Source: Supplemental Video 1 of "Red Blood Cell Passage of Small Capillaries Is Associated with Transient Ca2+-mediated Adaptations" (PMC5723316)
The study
The authors apply different kinds of mechanical stimulation to healthy human red blood cells, use intracellular calcium as the read-out, and test the roles of mechano-sensitive channels and the Gardos channel (a calcium-activated potassium channel) with inhibitors.

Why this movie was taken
It is an example recording from a microfluidic chip built to mimic a small capillary. Human red blood cells without inhibitor, loaded with the calcium dye Fluo-4 (brighter when calcium rises), are pushed by a syringe pump at about 3–5 µm/s along a channel 5 µm high and 8 µm wide, with constrictions 3 µm wide and 10 µm long. One channel is shown lengthwise, with the narrow part near the middle of the frame; one cell is followed by a second, smaller one. Single-colour confocal fluorescence, 60x objective, 500 ms exposure, apparently in the "fire" look-up table used in the figures (dark blue low, through purple and red to yellow-white high). 21 frames; no clock or scale bar is printed, and the exact frame interval is not stated.

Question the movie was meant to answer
Does the Fluo-4 signal of a red blood cell change as it moves through the channel and its constriction, and if so, when and by how much in each cell?

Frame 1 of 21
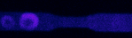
Two human red blood cells are approaching a capillary-like constriction, both still near the low end of the Fluo-4 scale, so this frame gives the baseline before squeezing. With no nucleus or internal calcium store of the usual kind, a red cell relies on its membrane: calcium leaks in slowly, the plasma-membrane calcium pump expels it, and free calcium normally stays at tens of nanomolar. In other work, membrane stretch opens mechanosensitive channels such as Piezo1; the calcium that enters can activate the Gardos channel, so potassium, chloride and water leave and the cell shrinks. The experiment asks whether passage through a gap narrower than the cell triggers that entry.

The leading cell nearly spans the 8 µm channel, so it will have to fold or elongate to pass, while the smaller follower, about 6 µm across, has more clearance. Both show a brighter rim around a dim centre, as expected of biconcave discs with less dye-filled cytoplasm in the middle. The leader is brighter, especially along one side and its front, but thickness, tilt or dye loading could explain this as well as higher calcium. The fluid itself glows faintly, from extracellular dye or background, and does so more strongly downstream. It brightens gradually along the channel, which suggests uneven illumination, so a cell moving forward could look brighter without any calcium entering.

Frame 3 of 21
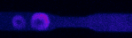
The flow carries both red cells forward together, and the leader reaches the start of the taper without yet being squeezed. Each travels roughly 5 µm, slightly less in the second step than in the first, with the gap between them nearly constant. Both keep their rounded outline and dim centre, so the leader's membrane and spectrin skeleton have not undergone any obvious new deformation.

Both cells' Fluo-4 signals rise by about a tenth above the surrounding fluid, and the fluid itself is brighter where they now are. Because the unsqueezed follower gains as much in proportion as the leader, much of this probably comes from moving into a better-lit part of the channel. The leader adds a local change: its front and one flank, already the brightest, gain about a quarter, while its rear hardly changes. This could be an early calcium entry where the membrane comes near the wall. However, free calcium and dye should spread across such a small cell within about a second, so the lasting asymmetry more likely reflects thicker cytoplasm or tilt. Only a rise across the whole cell, beyond that of its surroundings, would be convincing evidence of channel opening.

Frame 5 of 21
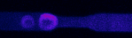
The leading red cell starts to deform as the flow presses it into the taper. Its front narrows to fit the converging walls, one flank flattens, and its broad body is still outside the gap. With excess membrane for its volume and a flexible spectrin skeleton, a red cell can do this by bending and shearing, with little change in membrane area. The follower stays round and closes in slightly, suggesting that the leader is beginning to meet resistance.

The leader's strongest Fluo-4 signal shifts from the front to the flank against the wall, while its rear and opposite rim hardly change. Averaged over the whole cell, its signal above the surrounding fluid stays level. Cytoplasm displaced toward that flank, or a slight rotation, would explain such a moving crescent. A small calcium entry through stretch-activated channels cannot be excluded, but this first bending brings no detectable cell-wide rise, and the centre remains dim. The follower shows no rise either, so nothing suggests that flow in the wide channel alone is raising its calcium.

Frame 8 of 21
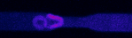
The narrowing walls fold the leading red cell into a wedge as its front enters the constriction, and its body still lags in the taper. It advances at only about half the follower's speed, so the smaller cell closes the gap and overlaps its rear. The leader narrows without any clear change from its length of about 8 µm, although its hidden tail leaves some uncertainty. It is therefore probably folding and thickening in the channel's depth, using its spare membrane, rather than stretching lengthwise.

Its Fluo-4 signal now forms two strong bands along the walls that meet at the front. The second band is new, but the original one is hardly brighter, so cytoplasm gathering into the folded flanks explains much of this. Some calcium entry through stretched membrane remains possible, but no clear cell-wide rise is visible. The follower brightens mainly where its front edge lies over the leader's rear, so two rims probably add there; its free rear half stays level. It is still round and outside the gap.

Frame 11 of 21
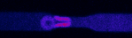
The leading red cell finishes folding and slides into the constriction, with only its tail still in the taper. Its wedge closes into two nearly parallel bands along the walls, while its length hardly changes, which supports folding of the disc along the flow rather than stretching. The leader creeps forward by about 0.9 µm in each of two frames, then by 1.6 µm as the fold closes, suggesting that reshaping the membrane and spectrin skeleton was the main resistance. The follower slows behind it and enters the taper, still round.

The leader's Fluo-4 signal rises by about half in the newer band, which now exceeds the older one by about a tenth; the older band holds steady and the front between them does not dim. A small calcium entry through stretched membrane could be adding to the signal. However, the rim standing on edge would also put more dye in the light path, and the dim slit persists. The follower's free rear half brightens by roughly a sixth while it is held up behind the leader, only part of which is matched by brighter fluid around it. That could be a small calcium rise or slight thickening; it is too small to tell which.

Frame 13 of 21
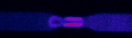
The leading red cell now lies entirely inside the constriction, folded into two parallel bands, with its front near the start of the widening. Its steps lengthen to about 2.3 and then 3 µm, nearly double its pace on entering, which fits reshaping at the entrance being the main resistance. With its tail drawn in, it measures about 8 µm from end to end, much the same as its diameter before squeezing. It has therefore fitted the gap mainly by folding across its width, with no clear net lengthening.

The leader's strongest Fluo-4 signal extends along both bands, most evenly in the newer one, but its peak does not rise. Cytoplasm evening out along the fold could produce this. A modest calcium entry through stretched membrane remains possible, but not a large surge. Its signal after release may help separate the two, depending on how fast the calcium pump would clear such a load.

The follower, pressed close behind, starts to deform: its front narrows to a blunt point and its body becomes slimmer and longer. Its rim does not brighten, so this early bending triggers no visible calcium response.

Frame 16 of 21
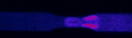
The leading red cell starts to unfold as its front leaves the constriction. Its two bands swing apart along the widening walls while its tail is still confined. Its front slows more than its rear, so the cell shortens and broadens again, as expected where the flow spreads into a wider channel and the spectrin skeleton can recoil.

The leader's strongest Fluo-4 signal stays about the same, gathering toward the front of both bands as the tail dims. Its persistence during partial release leaves room for a modest calcium rise, but the rim is still thick and folded, and the brighter fluid beyond the gap may add to it. There is no sudden surge on exit.

The follower becomes a slightly longer, blunt cylinder and enters the constriction without an obvious stall, probably helped by its smaller size. Its dim centre narrows to a slit and its signal looks slightly fuller, which compaction alone could produce; its rim stays far below the leader's.

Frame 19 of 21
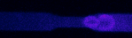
The leading red cell springs back to a nearly round disc as the constriction releases it, so the folding was largely elastic: the spectrin skeleton restores the shape once the walls stop pressing. It slows in the wider channel, and the follower catches up and overlaps its rear.

The leader's strong Fluo-4 bands collapse within two frames of opening, leaving an evener rim, a dim centre and one slightly brighter flank. Staggered loss and a refilled rim favour cytoplasm spreading out of thick folds. A brief calcium rise may still have contributed, because estimates of clearance differ widely: a model of human red cells has the membrane pump restoring calcium within seconds (PMC7928492), whereas mouse red cells stretched by suction needed about 21 seconds to lose half their rise (PMC4456639). A large, lasting rise is not supported.

The follower leaves almost freely, shortening and rounding, and its slit reopens into an oval. Its rim looks slightly brighter, but the fluid around it brightens at least as much, and its signal above that fluid does not rise. Its exit therefore gives no evidence of late calcium entry.

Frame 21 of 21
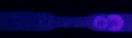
Both red cells complete their recovery and drift on in the wide channel, so the passage leaves no obvious lasting deformation. The follower shortens further into a round disc as its oval centre opens into a ring, again fitting elastic recoil of the spectrin skeleton. The leader still nearly spans the channel, giving no sign of marked Gardos-driven shrinkage, though this brief view would probably miss slow water loss.

The follower's Fluo-4 signal eases slightly as it rounds up and separates from the leader, ending about as far above the surrounding fluid as when it approached the gap.

The leader's signal strengthens again by about a tenth, in a crescent along its front and flank, and its dim centre partly fills in the last frame. A small delayed calcium rise could do this after the squeeze has ended, but so could tilt, cytoplasm redistribution or the brighter fluid here. The leader still stands less far above that fluid than before it was squeezed. With recording ending here, neither cell shows a clear, large calcium response, and a modest one in the leader remains unresolved.

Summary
Red cells pass a narrow capillary by bending and shearing spare membrane over an elastic spectrin skeleton. Calcium entering through stretched membrane would have to outpace the calcium pump to raise Fluo-4. No clock is shown; the stated speed suggests roughly half a second or slightly more per frame.

The larger leader starts as a disc nearly spanning the channel (frame 1), begins deforming at the taper (frame 5) and slows while folding into a wedge (frame 8). It slides in as two parallel bands (frame 11), lies fully inside by frame 13 at about its original 8 µm length, unfolds from frame 16 and is nearly round by frame 19. The smaller follower enters with little stall, becomes a blunt cylinder (frame 16) and rounds up by frame 21.

The leader's Fluo-4 bands strengthen through folding and confinement, collapse on release, then the cell brightens slightly. The follower gains a little at the taper. Both recover their shape, so their deformation is largely elastic, with no visible sign of marked shrinkage.

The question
Partly answered. Above the surrounding fluid, the leader's brightest parts gain roughly 70% between frames 1 and 11, stay there to frame 16, and by frame 19 have dropped below their starting level. Its average rises by about half, but its outline shrinks: summed over the cell, the signal in frames 14–16 is close to that in frame 1. Folding that concentrates dye in the light path could therefore explain most of the gain. A thin optical slice may miss part of a folded cell, so a brief calcium rise is not excluded.

The follower's free rear half stands about 30% higher above the fluid in frame 10 than in frame 1. It stays slightly raised to frame 16 and is back near its start by frame 21. Its late brightening merely follows the fluid, which is about twice as bright downstream as upstream, probably from uneven illumination. No calibration bar is shown, so these are relative amounts; neither cell approaches the top of the scale.

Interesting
1. The larger cell gives the stronger signal. Greater deformation may open more channels, or cell age and dye loading may differ, since it was brighter from the start; tighter folding alone would also do it. Confidence is low with two cells. Test many cells, relating size and age to the change in a ratiometric calcium signal, with and without the Piezo1 blocker GsMTx4.

2. The leader's bands vanish within two frames of release. Unfolding would do this at once, whereas calcium must be pumped out: a model of human red cells allows recovery within seconds (PMC7928492), but suction-stretched mouse red cells took about 21 seconds to halve their rise (PMC4456639). The speed of the loss is clear; its cause is not. Faster imaging with a calcium-insensitive cytoplasmic dye, and calcium-free medium as a control, would separate the two.

3. The leader folds, leaving a slit along the flow, whereas the follower mostly slims and lengthens. Folding concentrates curvature and might stress membrane differently from elongation. I am fairly confident of the two shapes, but not of any link to calcium. Fast three-dimensional imaging with a membrane dye, across several gap widths, could map curvature against calcium.

